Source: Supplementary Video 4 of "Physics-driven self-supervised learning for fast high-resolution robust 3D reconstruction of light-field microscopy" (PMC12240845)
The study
The authors develop SeReNet, a neural network that turns scanning light-field microscope images into 3D volumes, and use it to film cells in living animals, including mice with liver injury.

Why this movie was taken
It follows immune cells during recovery from liver ischaemia-reperfusion injury (LIRI). Male wild-type C57BL/6J mice had 70% of the liver clamped for 1 h, then reperfused; the exposed liver of the anaesthetised mouse was imaged about 24 h later. Injected labels: F4/80 antibody (magenta, Kupffer cells), WGA (blue, vessels) and Ly6G antibody (green, neutrophils). The text describes two parts; part I concerns neutrophils and Kupffer cells, part II Kupffer cells. The closing frame shows only F4/80 and WGA, with two arrowheads labelled "Retraction fiber" and, at right, plots of left and right fiber length (µm) against time (min). It has a 10 µm scale bar, playing speed x595 and a clock at 01:12:34. Timing of the earlier part is not known from the frames supplied.

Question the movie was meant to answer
How do the labelled immune cells and their fibers behave over time in the injured liver, and how do the cells relate to their neighbours?

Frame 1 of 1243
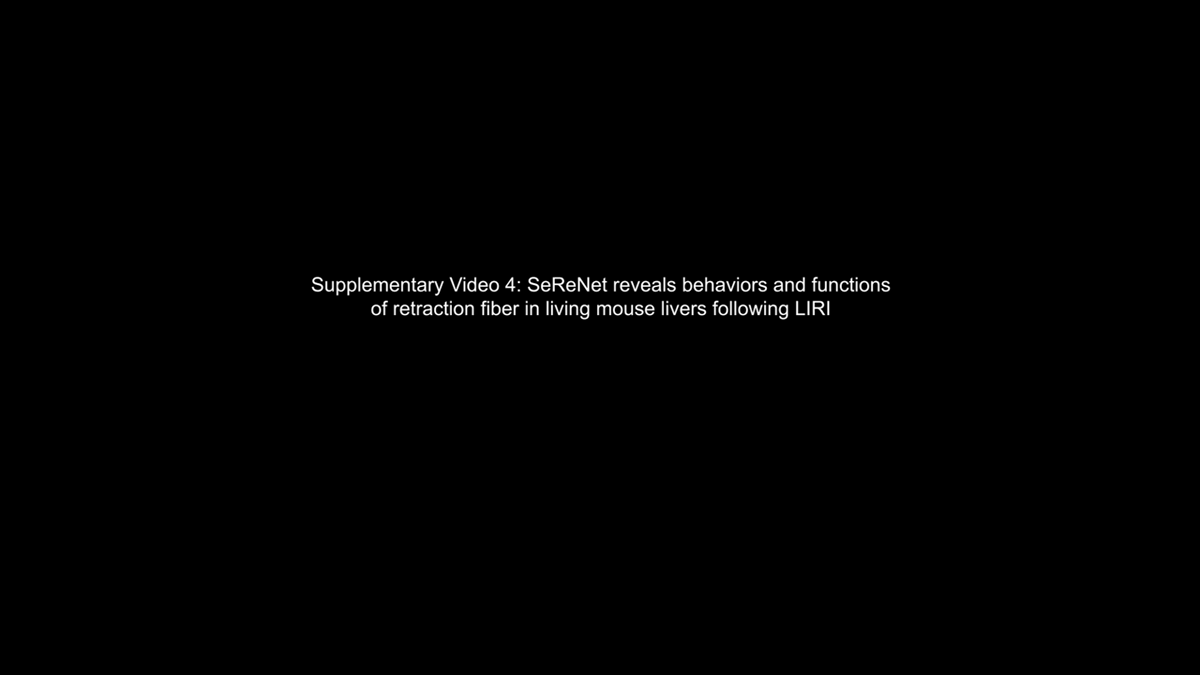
The system is the mouse liver about a day after its blood supply was clamped and restored. Blood normally percolates through sinusoids, narrow capillaries lined by fenestrated endothelium, where resident macrophages, the Kupffer cells, sit in the lumen and reach processes along and through the wall to capture debris and microbes. In other studies of this injury, ischaemia and the oxidative burst at reflow kill hepatocytes and endothelial cells, whose danger signals activate Kupffer cells and draw in neutrophils; these can worsen damage but also help clear dead tissue. Here F4/80 antibody marks Kupffer cells, Ly6G antibody marks neutrophils, and WGA, which binds endothelial surface sugars, outlines the vessels.

The experiment is about to probe retraction fibers, thin membrane tethers, typically actin-containing, left behind when a cell body or edge withdraws while some adhesions hold. In cultured and some in vivo migrating cells, such fibers can bear migrasomes, vesicles that may pass signals to neighbours. Changing fiber length should reveal cell movement and adhesion, and contacts may suggest communication, though not prove it.

The opening frame is only a title, naming retraction fiber "behaviors and functions" after LIRI, so the state of the cells and vessels cannot yet be judged.

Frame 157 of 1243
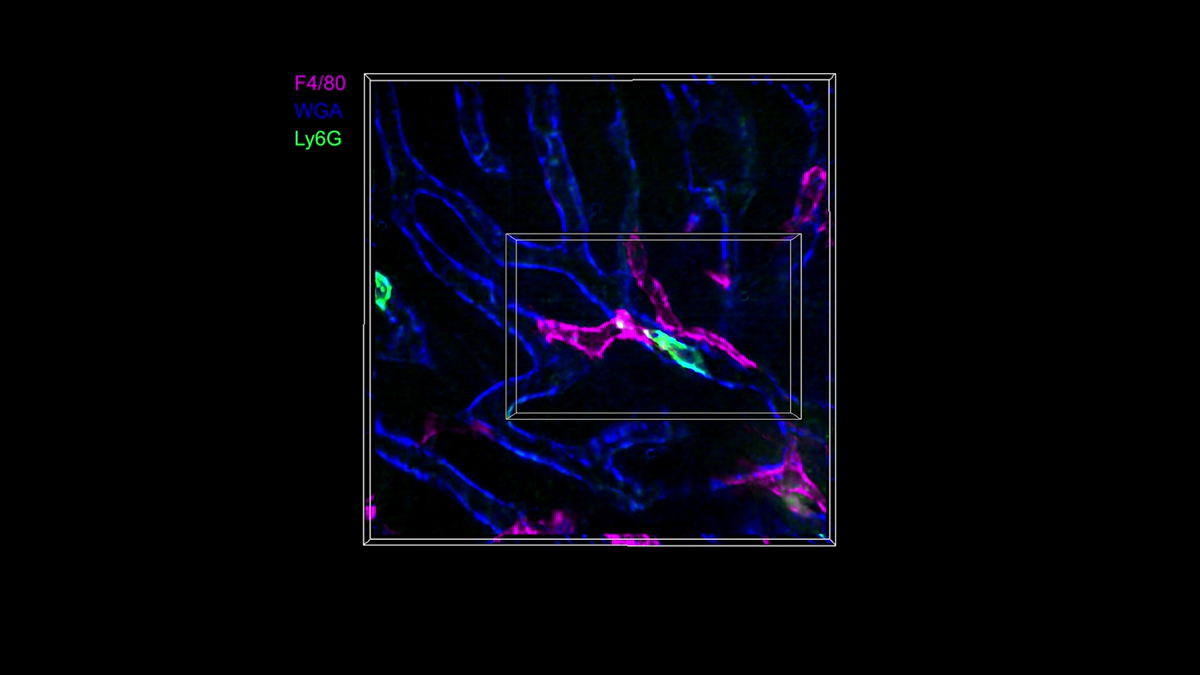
A neutrophil sits against a Kupffer cell in a sinusoid and stretches away from it along the vessel while its near end stays close. The Ly6G-labelled cell is oval and about 15–19 µm long over the first 3 min, then is drawn out along the WGA-lined wall to about 21–25 µm by 00:04:19. The Kupffer cell keeps its branched shape across the vessel junction, so the neutrophil is doing most of the moving. Actin growth at its front, with adhesion holding the rear, would probably produce this shape; in other liver studies, neutrophils hold the sinusoid wall through Mac-1 or CD44, depending on the stimulus (PMC4330908).

F4/80 and Ly6G overlap at the near end, and at the start F4/80 also runs along the neutrophil's flank. This fits close contact with a Kupffer process but could also be blur or stacking in depth. The contact could become the anchor for a fiber, though no thin tether is clear yet. A second neutrophil shows little net displacement and lies roughly 15–20 µm from the nearest Kupffer cell, so it is not a second contact; fainter Ly6G over a Kupffer cell near the edge of the field could be one.

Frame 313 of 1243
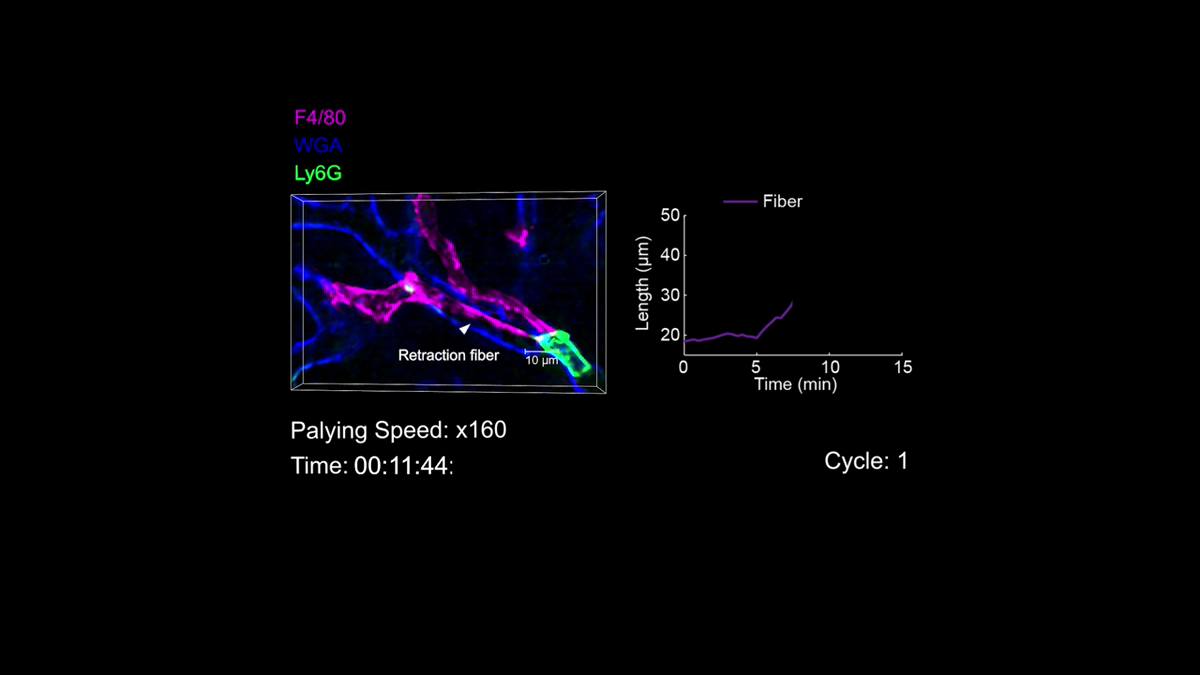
The neutrophil crawls away along the sinusoid, and a thin strand of Kupffer cell membrane lengthens behind it, still joined to its rear. The strand carries F4/80, so it is mainly Kupffer cell material, which revises my earlier idea of the neutrophil's rear acting as the tether. Between 00:04:20 and 00:11:44 the neutrophil's rear moves from about 10 to 42 µm from the Kupffer cell's junction, roughly 4 µm/min, and F4/80 follows it all the way. The plotted fiber length instead stays near 18–20 µm for about 5 min and then reaches about 28 µm, so it probably counts only part of the strand.

The Kupffer cell's main body and branches hardly shift, so adhesion at the contact, where F4/80 and Ly6G overlap, probably lets the crawling neutrophil draw out the membrane. The Kupffer cell could instead be extending a process by its own actin growth, and neither measure of length separates these.

A small overlap spot stays on the Kupffer cell body after the neutrophil leaves, so it is not the neutrophil's rear; it may be retained or engulfed neutrophil material.

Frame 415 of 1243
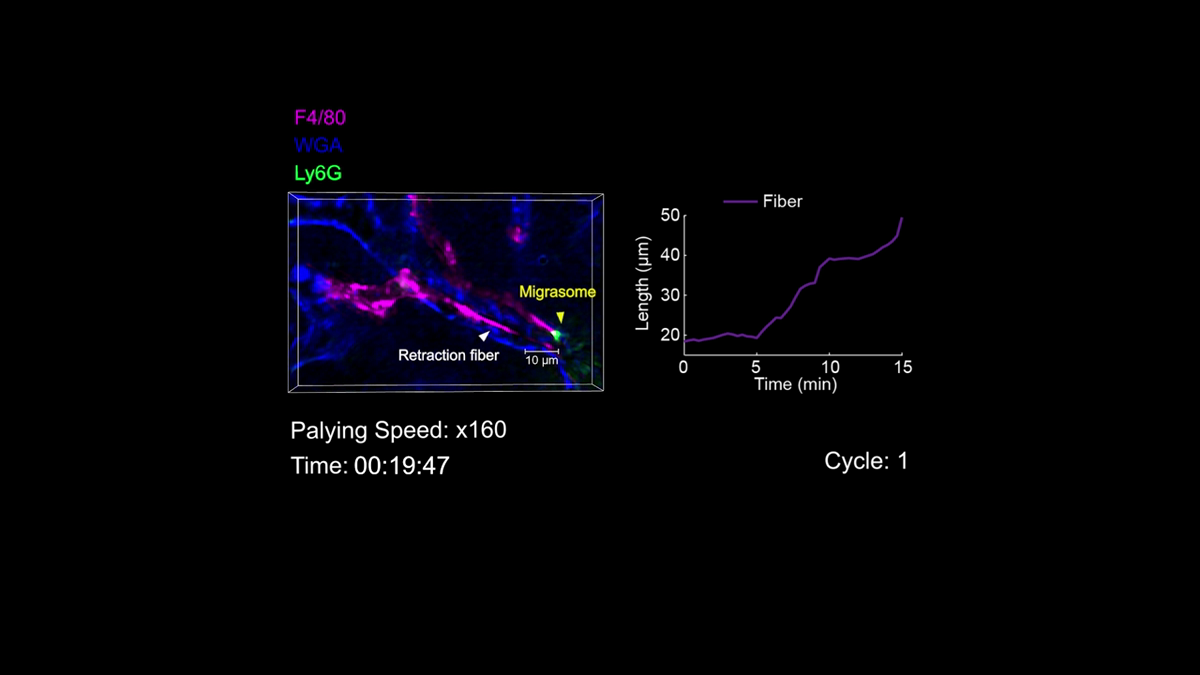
The neutrophil leaves its contact with the Kupffer cells but sheds a piece of itself there. By about 00:15:34 its body has parted from the neighbouring F4/80-labelled process, and a compact Ly6G-bright spot stays at that tip, elongated at first and about 3 µm across by 00:19:47. The authors label it a migrasome. Ly6G suggests neutrophil membrane; a torn adhesive tail would look similar. Being held on a macrophage tip could allow uptake or signalling, but neither is shown.

The neutrophil does not visibly crawl further. Its leading end stops advancing soon after 00:11:44, the body shortens from about 20 to 9 µm, and after 00:17 only streaked Ly6G haze remains where it stood. It is probably turning out of the imaged depth, though lysis is possible.

The plotted fiber length rises in steps from 28 to about 39 µm, pauses for about 2 min, then reaches about 49 µm. The F4/80 strand itself reaches only from about 42 to 46 µm from the Kupffer junction, so most of its extension came before the neutrophil stopped.

The earlier overlap spot on the Kupffer body fades while F4/80 around it stays bright; digestion or a shift in depth could explain it.

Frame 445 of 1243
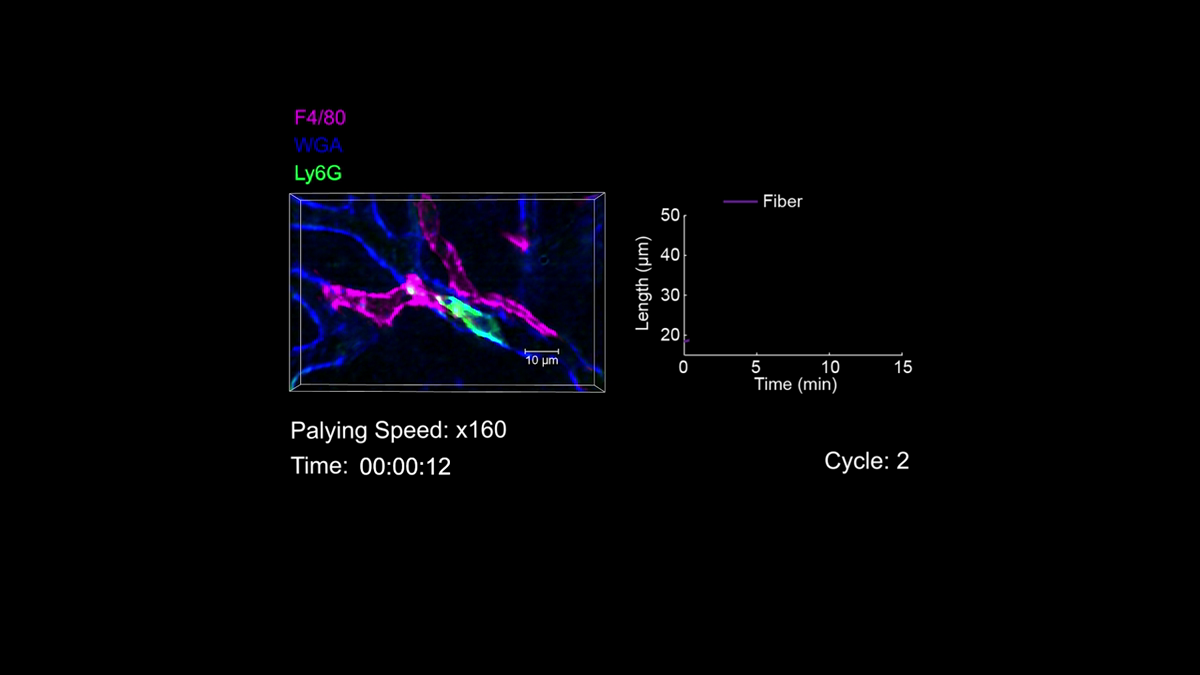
The system has not moved on: the enlarged view starts again as a second cycle, so the neutrophil's return to the Kupffer cell is a replay. The clock reads 00:00:12, but the cells stand as they did at 00:04:20 in the first run, when the neutrophil had already stretched to about 25 µm. Times in this cycle therefore cannot be compared directly with the first.

Setting beginning against end does sharpen the story. Here the tip of the neighbouring F4/80-labelled process carries no Ly6G-bright spot, so the putative migrasome arrived there during the recording. The overlap spot on the Kupffer cell body, by contrast, is already present and apart from the neutrophil. At the very opening it lay within about 2 µm of the neutrophil's near end, so it may be a piece this cell left behind, though earlier uptake is possible. Its later fading is weak evidence for digestion, because F4/80 on a nearby process also dims by the end.

The neutrophil lies where the F4/80 strand later runs, which fits membrane drawn out along its path, but growth of a Kupffer process into the vacated space would look the same. F4/80 along its flank at the opening also means that part of the strand may have been exposed rather than newly made.

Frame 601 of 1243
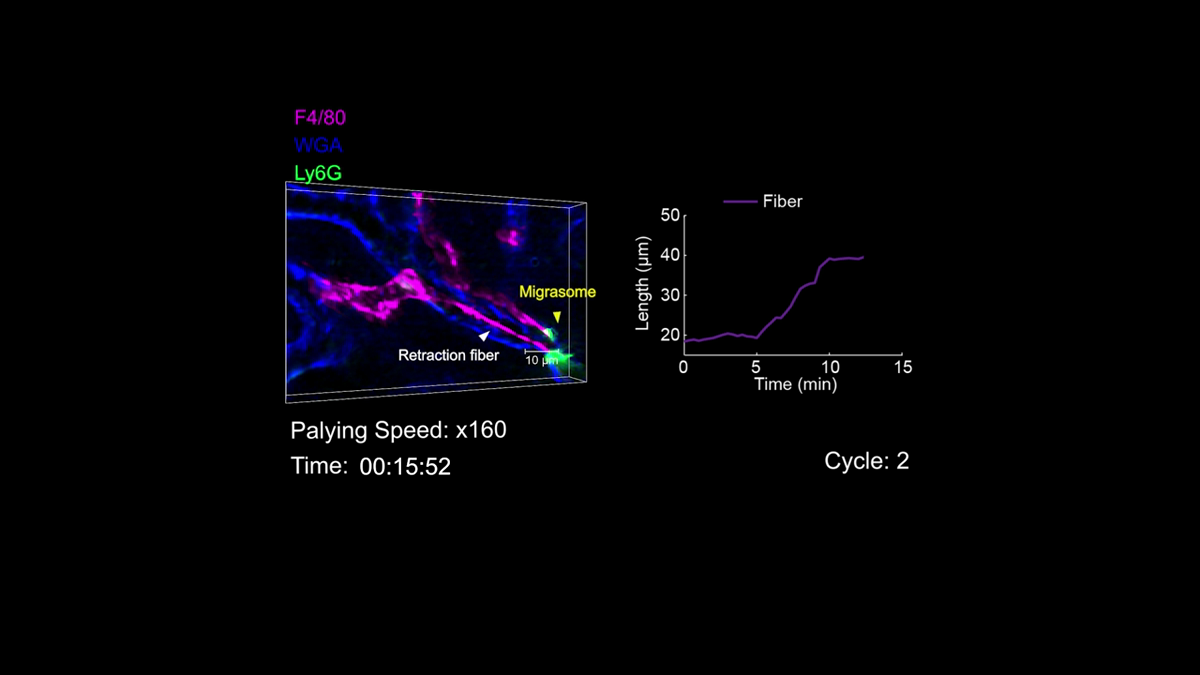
The replay makes the order of events clearer: the neutrophil crawls first, and the Kupffer strand is drawn into the path behind it. On the first run's clock, the neutrophil's rear advances almost 20 µm between 00:04:20 and about 00:08:30, while plotted fiber length stays near 19–20 µm, so that length is not simply neutrophil displacement. The F4/80 strand is patchy at about 00:10:30 but mostly continuous and straight by about 00:12:40, as expected of membrane pulled taut, though an actin-driven process could also straighten. The replay's own clock spreads the same events over nearly 20 min; the plot's 15 min agree with the first run, in which plotted growth averages about 4 µm/min between minutes 5 and 10.

The labelled migrasome forms at a second contact. The neutrophil's flank touches the neighbouring F4/80-positive tip by about 00:08:30 and remains there at about 00:14:30; about a minute later its body has parted, leaving the Ly6G spot. Adhesion there probably outlasted the pull and tore or pinched off membrane. By then the neutrophil's leading end has stopped advancing and the strand's reach hardly changes, so pulling had probably slackened.

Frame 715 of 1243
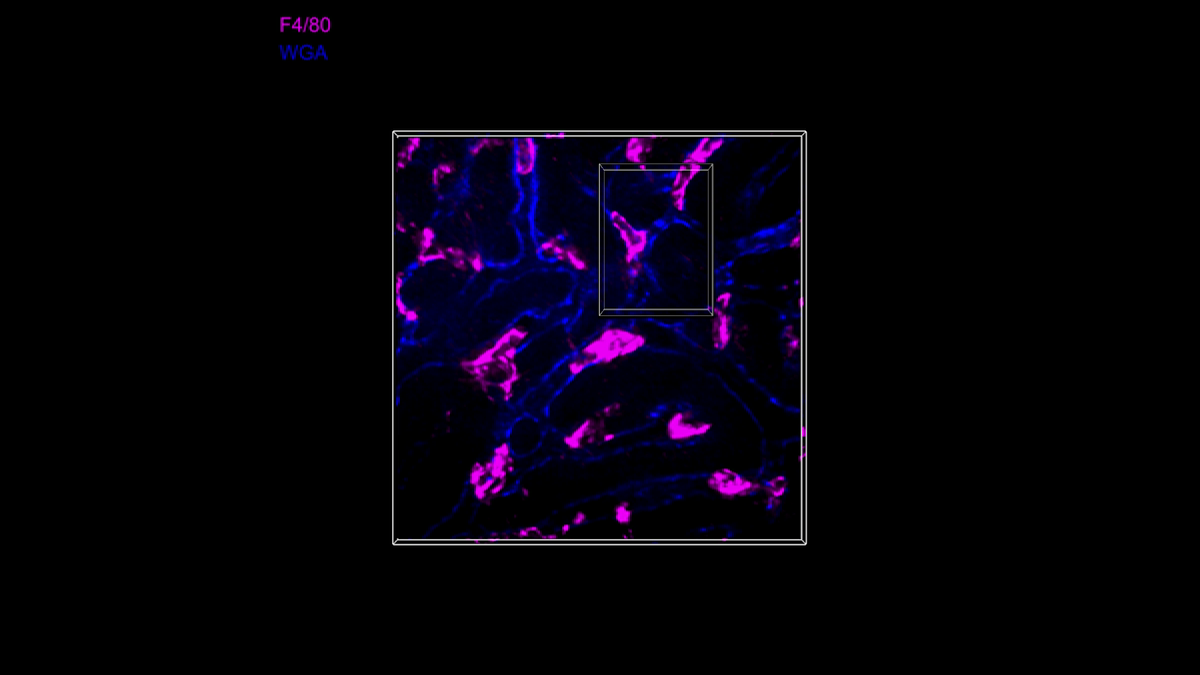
The first neutrophil encounter ends with the putative migrasome outlasting its source: the Ly6G-bright spot stays on the neighbouring Kupffer tip after the neutrophil body gives way to diffuse Ly6G signal. Plotted fiber length climbs from about 39 to 49 µm, yet the F4/80 strand reaches only a micrometre or two further, and its distal part grows thinner and fainter. I therefore cannot confirm the late growth by eye, or attribute it to continued pulling. The strand does not recoil once the neutrophil is gone, so adhesion to the vessel wall probably holds it.

The second part turns to a pair of Kupffer cells. Across roughly 200 µm of liver, F4/80-positive cells sit separately along WGA-outlined sinusoids, some compact and some branched, as expected of resident macrophages. The selected forked cell and elongated neighbour lie about 15–20 µm apart near a vessel junction, with no clear F4/80 bridge yet. No movement is evident here; the cells enlarge because the view zooms. Ly6G is not shown, so neutrophils cannot be excluded as the pullers of any fibers that grow between them.

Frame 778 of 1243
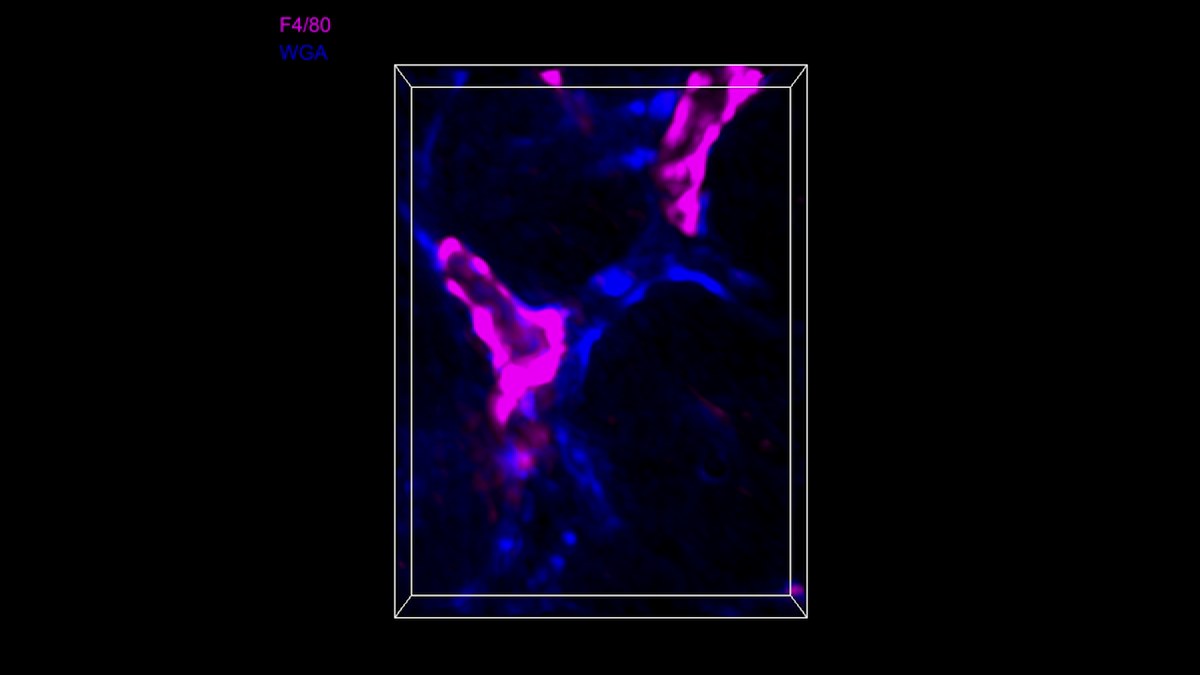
The two Kupffer cells and their vessels show no change here; the same moment is simply magnified, so this is the baseline against which fiber growth can be judged.

The closer view suggests how the cells are placed to interact. A WGA-lined sinusoid branch appears to run from the forked cell toward its elongated neighbour, so the gap of about 20 µm is probably open vessel that a process or crawling cell could follow. No F4/80 strand crosses it yet. F4/80 is strong along both cells' edges and weaker inside, as expected of antibody bound to surface membrane, although a cell spread around the sinusoid wall would give a similar outline.

Below the forked cell's lower tip lies patchy, faint F4/80, partly overlapping WGA. It may be thin or deeper processes, or membrane shed earlier; because it is already present, it should not be counted as a newly formed fiber.

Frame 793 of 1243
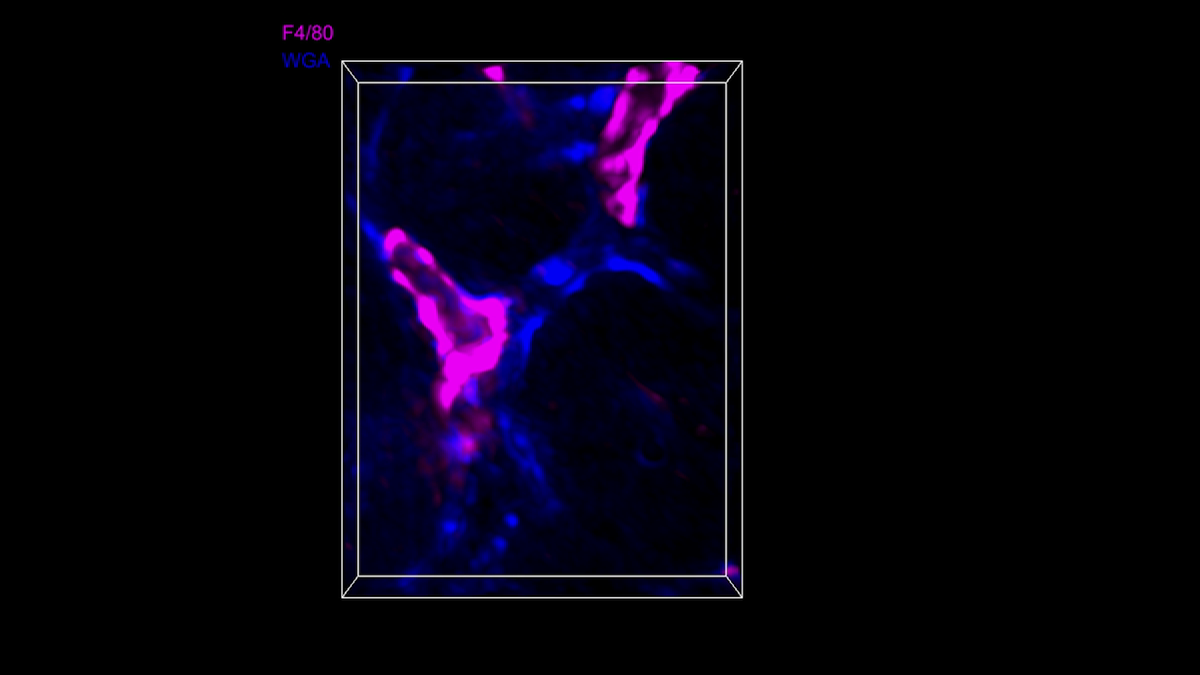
The Kupffer cells and sinusoids do not visibly change here; the same moment is only being reframed, so neither cell has yet extended or withdrawn a process.

The held view does refine the baseline. Very faint F4/80 already lies just beyond the forked cell's shoulder, facing its neighbour, and a trace touches a rounded WGA-bright body in the gap. These may be thin membrane, or weak background from antibody, so a later fiber here could thicken or lengthen from something already present rather than begin from nothing.

I earlier called the gap probably open vessel, but that rounded body could partly fill it. It may be a bulge of sinusoidal endothelium around a nucleus, or an adherent blood cell, since WGA also binds sugars on leukocytes and platelets. Without Ly6G shown, its identity stays open. The dark areas flanking the vessels are probably unlabelled hepatocytes, leaving the sinusoid as the likely route for any process.

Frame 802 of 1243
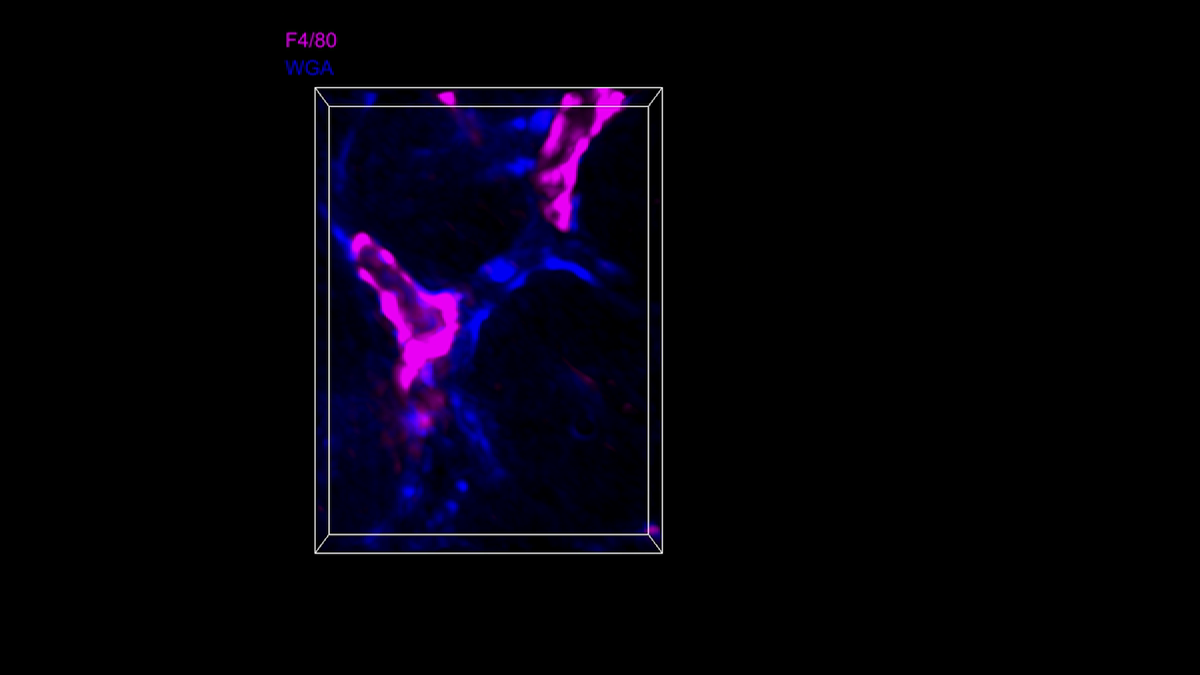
The Kupffer cells and sinusoids have not changed: this is still the same moment, shown smaller, and the forked cell, its neighbour and the rounded WGA-bright body between them keep their shapes and relative spacing. It therefore says nothing yet about whether either cell is motile or firmly anchored, and the unbridged gap remains the starting state for any fiber growth.

One limit matters for what follows. The elongated neighbour, about 30 µm long in the earlier wide field, is cut off in this view at the end facing away from the forked cell, so only its near tip can be followed. If that tip later withdraws, the whole cell might be crawling along its sinusoid or only one process retracting, and a fiber left behind would look much the same in either case. The forked cell's main F4/80-positive body lies within the view, so its movements should be easier to interpret.

